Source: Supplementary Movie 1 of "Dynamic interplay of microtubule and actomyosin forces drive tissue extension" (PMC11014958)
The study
The authors examine the developing Drosophila pupal wing, whose epithelium changes shape between about 14.5 and 18 h after pupal formation (hAPF), and ask what mechanical forces, from inside or outside the cells, contribute to cell and tissue shape.

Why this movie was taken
It is a mechanical test of forces coming from outside the wing blade. In live pupae at 18 hAPF, just before hinge contraction begins, a 355 nm laser pulse was applied along a line across the full width of one wing's hinge, near the hinge-blade border, to uncouple the blade from the hinge. The cells express Arm-GFP (Armadillo, shown in grey), which marks cell junctions and so outlines the cells. The movie opens with a title card, followed by a single rotated view of the hinge region before and after ablation. Frames were taken 5 min apart with a 40x objective; a clock in minutes is printed at top left and reads 15 min in the last frame. Scale bar 25 µm.

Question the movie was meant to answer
What happens to the tissue and to the shape of the wing cells, if anything, when the blade is cut from the hinge?

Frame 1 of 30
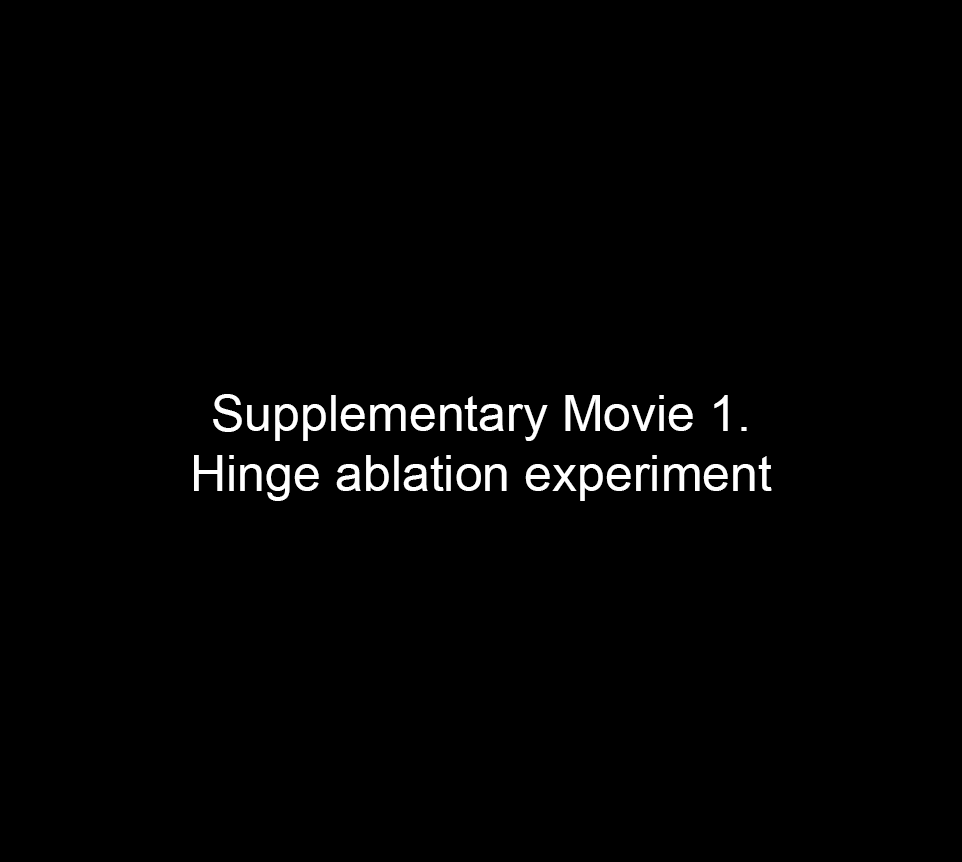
The pupal wing is a flat sac of two epithelial sheets, with a broad distal blade joined to the body through a narrower proximal hinge. Its cells hold together at apical adherens junctions, where E-cadherin binds Armadillo (β-catenin) and, through α-catenin, the contractile actomyosin cortex. Arm-GFP therefore outlines each cell at the level where tension passes from neighbour to neighbour. From other work, the blade margin is tethered to the overlying cuticle by the apical matrix protein Dumpy, and later hinge contraction pulls against those anchors, stretching the blade along its proximal-distal axis and driving cell elongation and rearrangement.

This experiment asks about the moment just before that, at 18 hAPF: is the hinge already pulling on the blade, or do blade cells get their shape from forces of their own? Cutting across the hinge breaks the mechanical link. If the link carried tension, the cut edges should spring apart and nearby stretched cells should relax within seconds to minutes; if it carried little, the gap should stay narrow and cell shapes should hold. Later changes could also include active wound contraction.

The movie is still on its title card, so no tissue is visible and the wing's starting state cannot yet be judged.

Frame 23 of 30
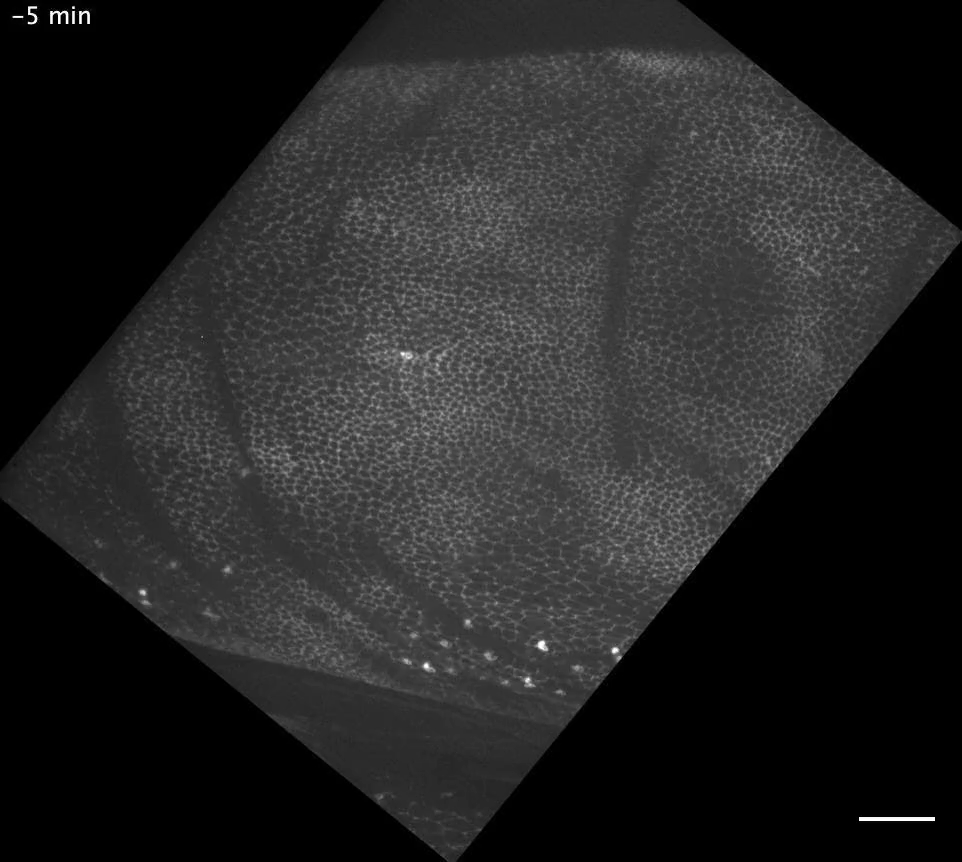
Before the cut, the hinge region is an intact, mechanically continuous epithelium. At −5 min, Arm-GFP outlines an essentially unbroken mesh of junctions, so a pull from the hinge could still pass cell to cell into the blade. The dark bands crossing the mesh are not wounds, since they precede the laser. They may be grooves where the apical surface dips out of the imaged plane, or shading from creases in the overlying pupal cuticle; a single still image cannot say which.

Cell shape already varies by region. Many cells are small, compact polygons, while some near one wing edge are larger and drawn out roughly along the wing's length. That elongation could come from tissue-scale stretching or from the cells' own polarised actomyosin and adhesion, and a still image of shape cannot separate the two. The scattered very bright cells near that edge may be sensory-organ cells or dying cells; Arm-GFP alone cannot say. This is the baseline for judging recoil and cell relaxation.

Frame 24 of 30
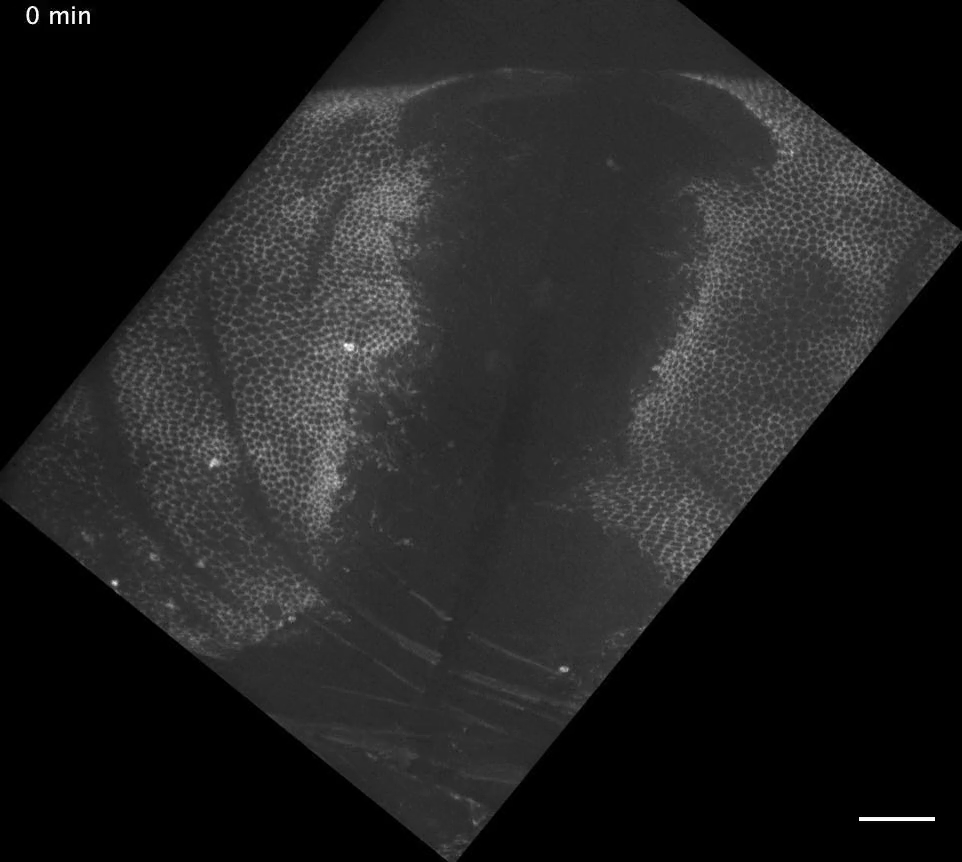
The laser has cut the hinge-blade epithelium almost completely across, and the two sides have drawn apart, as expected if it was already under tension. A gap of about 70–90 µm, wider near the wing edges, now separates them. A bright surviving cell has moved about 19 µm away from the cut, and tissue on the other side has shifted 18–25 µm the opposite way. Retraction therefore accounts for roughly half the gap; the rest is cells lost or out of view, including most of the very bright ones near one wing edge. At the opposite edge a thin curved rim still nearly bridges the wound.

Displacement falls with distance from the cut, so the sheet beside it has shortened by roughly 10–15%. Cells there are crowded and some are rounder, as expected if a pull was released. Their stronger Arm-GFP probably reflects crowded junctions or better focus, since minutes are short for making new protein. Fine strands across the wound continue the dark bands, so they are probably creases in the overlying cuticle; the straight line interrupting them is probably the laser's track. Five-minute sampling misses the initial recoil, so early active contraction could contribute.

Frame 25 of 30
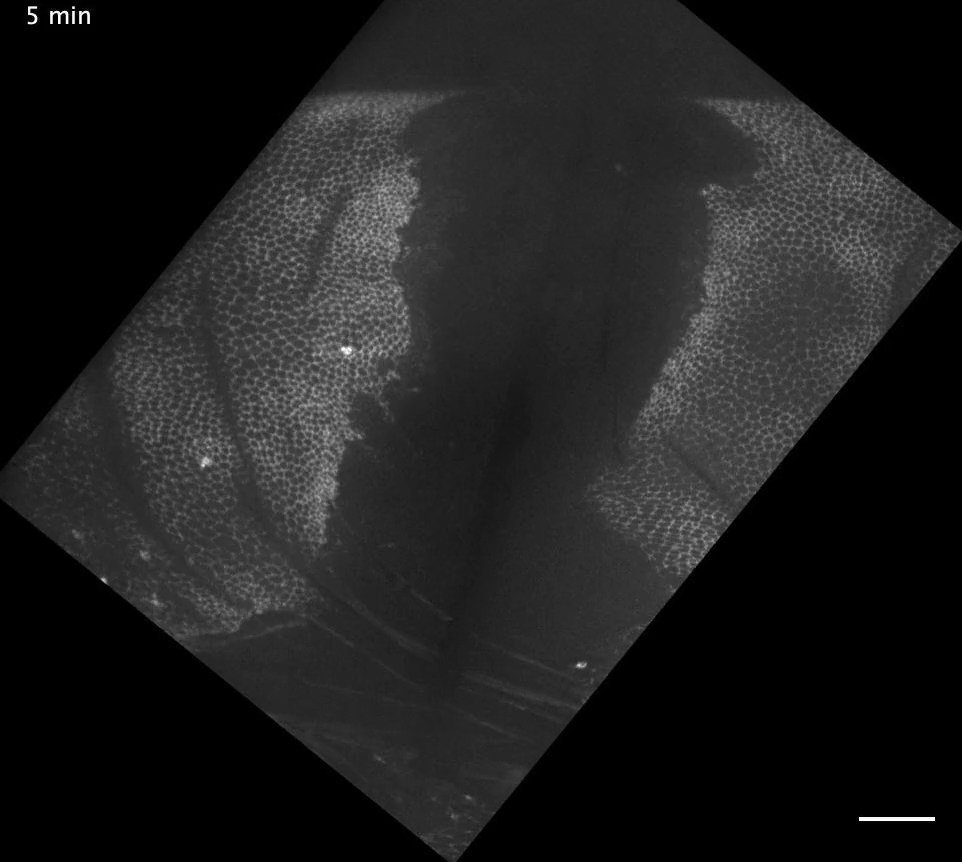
The cut epithelium is still drawing back, but far more slowly than in the first recoil. The bright cell that earlier moved about 19 µm shifts only 1–2 µm in these five minutes, while cells farther along on both sides move about 2–5 µm away from the cut. Most of the stored tension was therefore released before the first image, and the remainder probably relaxes as slow, viscous creep, perhaps with some active contraction.

Separation is now complete in view: the thin rim that nearly bridged the wound along one wing edge has gone, and beside its old position the wing edge on one side has sunk inward by roughly 7 µm. The wound margin is also cleaner. Most ragged junction fragments have disappeared, although one fringe remains, leaving compact cells with intact Arm-GFP outlines. Dying cells have probably detached or lost their junctions. A wound-edge actomyosin cable could be forming, but Arm-GFP does not report it, and the gap is not closing.

Relaxation is uneven: one projecting tongue of surviving cells remains elongated in aligned rows. The dark bands stay in place while cells slide past them, so they probably belong to the overlying cuticle rather than to the sheet.

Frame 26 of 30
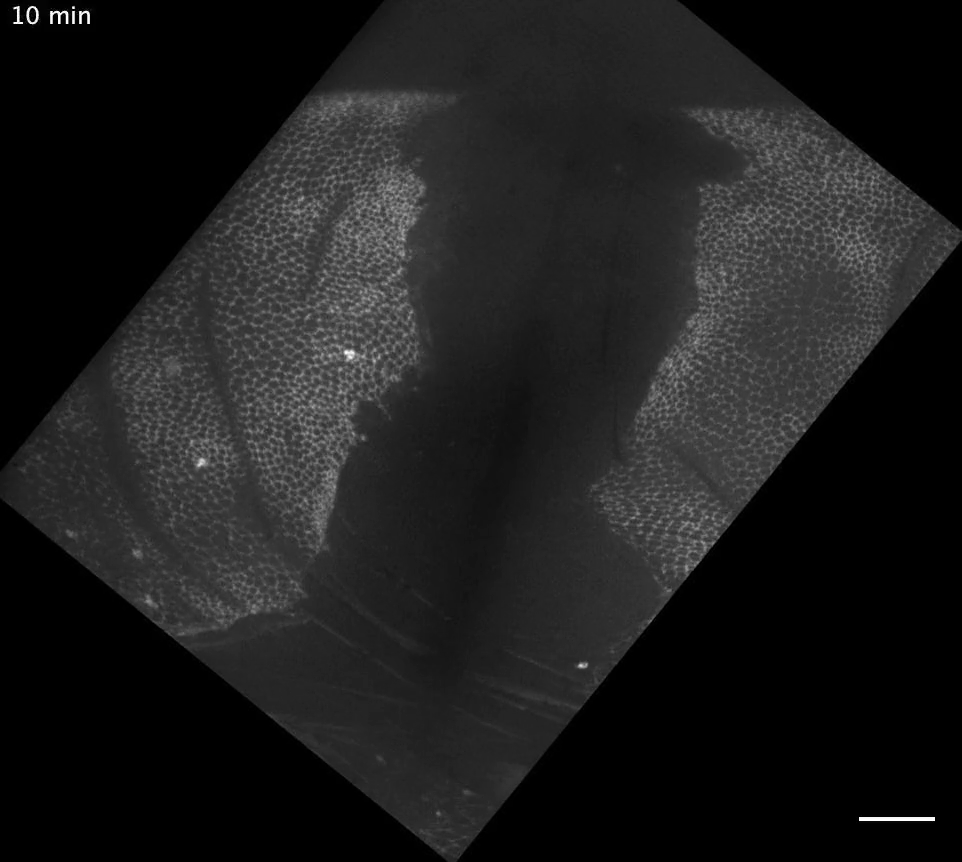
The wound has passed from recoil into slow, local recovery: along its middle, the margins have advanced about 1–3 µm into the gap, narrowing it by roughly 1–5 µm out of about 90. The tissue is not simply sliding back. On the side with the bright cell, that cell moves 1–2 µm toward the gap and the margin up to about 3 µm, while cells farther out still drift 1–2 µm away, so the intervening sheet is lengthening. On the other side, cells set back from the margin have almost stopped. Some cells near the first margin look slightly larger and less crowded, as re-expansion after the initial compaction would produce.

Near one wing edge the opposite happens: the sheet's corner keeps retreating and the wound there widens. Margin cells elsewhere may be spreading into the space, with protrusions or an actomyosin cable helping, but Arm-GFP reports neither; an edge flattening back into focus could also contribute. Closure this slow and partial does not undo the evidence for pre-existing tension. The projecting tongue barely moves and keeps its aligned, elongated cells, so their shape may depend on local forces or surviving attachments.

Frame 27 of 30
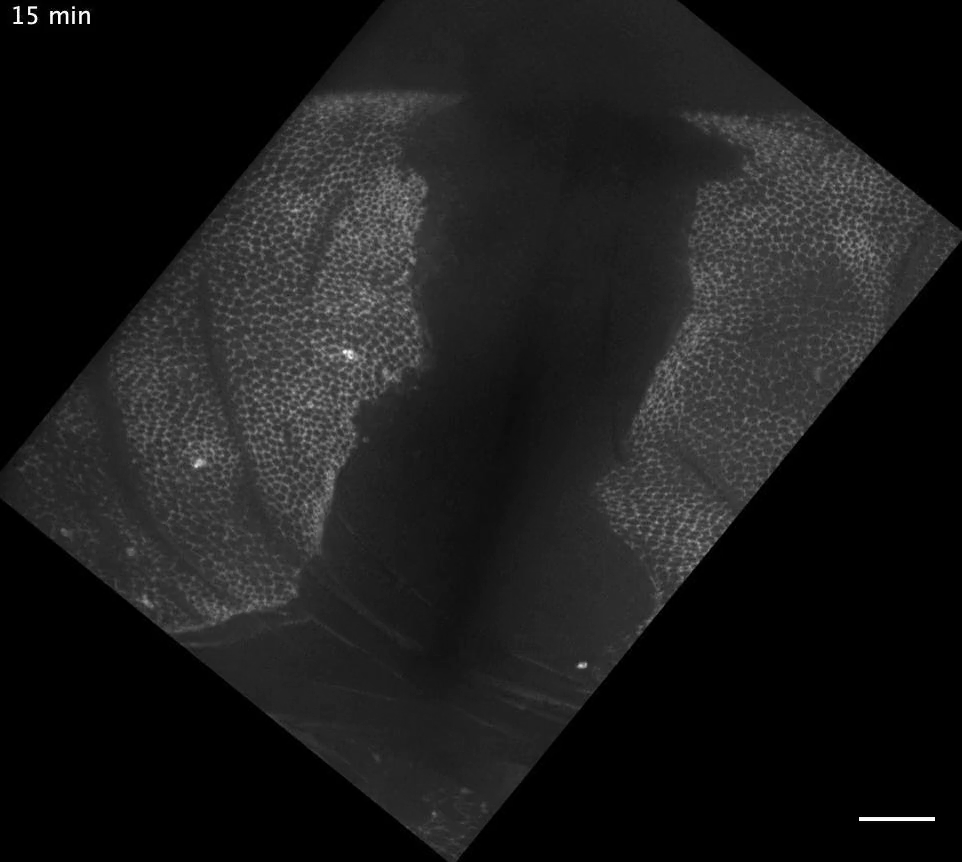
The wound continues its slow, patchy recovery, but hinge and blade remain mechanically separated. Margins advance by only about 1–2 µm in places. One edge mainly fills its notches, where ragged projections have given way to a smoother row of outlined cells. Margin cells are probably spreading or rounding up junctions left by dying neighbours, perhaps helped by an actomyosin cable that Arm-GFP does not report. The gap is still about 80–90 µm wide across most of its length and continues to widen near one wing edge, so the tissue is not closing as a whole.

The bright cell behind the edge is nearly stationary. Cells farther out on its side still drift about 1–2 µm away, whereas cells on the other side stay put or edge up to about 1 µm toward the gap. The retracted sheets are therefore not being hauled back together.

The projecting tongue is also changing: its tip draws back about 2 µm and its cells look slightly rounder and less strictly aligned. Their elongation may therefore have depended partly on tension that relaxes late, although a small focus change could contribute. Overall, the evidence still favours tension across this region before hinge contraction.

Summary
The hinge and blade form one epithelium, joined through adherens junctions coupled to actomyosin, so pulls can pass from cell to cell. At −5 min, Arm-GFP shows a continuous mesh. At 0 min a gap of about 70–90 µm, wider at the wing edges, had opened and only a thin rim nearly bridged it. Surviving cells had moved about 18–25 µm away near the cut and less farther off, so the sheet beside it had shortened by roughly 10–15%. Retraction explains roughly half the gap; the rest is lost tissue or cells out of view. This fits rapid release of stored tension. By 5 min the rim had gone, recoil had slowed to a few micrometres and most debris had cleared. From 10 to 15 min parts of the margins crept back, while tissue farther out on one side kept drifting away and the wound widened near one edge. The gap was still about 80–90 µm across its middle at 15 min and stays similar in the file's later frames, to 30 min. Early wound repair is plausible, but Arm-GFP does not show its machinery.

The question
The tissue retracts to both sides and cells near the cut become more crowded, with modest rounding in places. The hinge-blade region was therefore probably under tension before hinge contraction, and local cell packing depended partly on the intact link. Frames 23 and 24 show the change; frames 25–27 show that it lasts, with slow partial recovery. The answer is partial. Displacement of surviving cells shows that the gap is more than dead tissue, but 5-min sampling misses the initial recoil speed and allows early wound contraction. This is one wing without a control cut, and much of the blade is out of view. It cannot separate hinge pull from blade pull or show how far relaxation spreads. In other work, tension in the distal blade appeared minimal at 16 hAPF and strongly proximal-distal by 20 hAPF (PMC7617321), and a blade severed near the hinge at 15.5 hAPF did not shrink immediately (PMC4574473). Local recoil here need not mean that blade cells as a whole were held in shape by the hinge.

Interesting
First, the dark bands stay nearly fixed while cells retract past them, and some continue as strands or a faint line within the gap (frames 23–27). They are probably shadows or creases of overlying cuticle rather than epithelial folds. Fairly sure; z-stacks with a membrane and chitin label would test this.

Second, both lateral wing margins shift inward near the wound, by roughly 8–20 µm. Tissue released only along the wing's length should not narrow, so tension may also act across the width, perhaps through matrix anchors. Low to moderate confidence, since tilt, sinking or fluid loss from the cut wing could contribute. Cuts in two orientations, 3D imaging and Dumpy loss would help.

Third, the projecting tongue keeps aligned, elongated cells after the cut, rounding only slightly by 15 min. Local actomyosin, remaining attachments or compression during recoil could maintain them. Low confidence; track these cells with myosin imaging, then sever the tongue's attachments or inhibit Rho kinase.

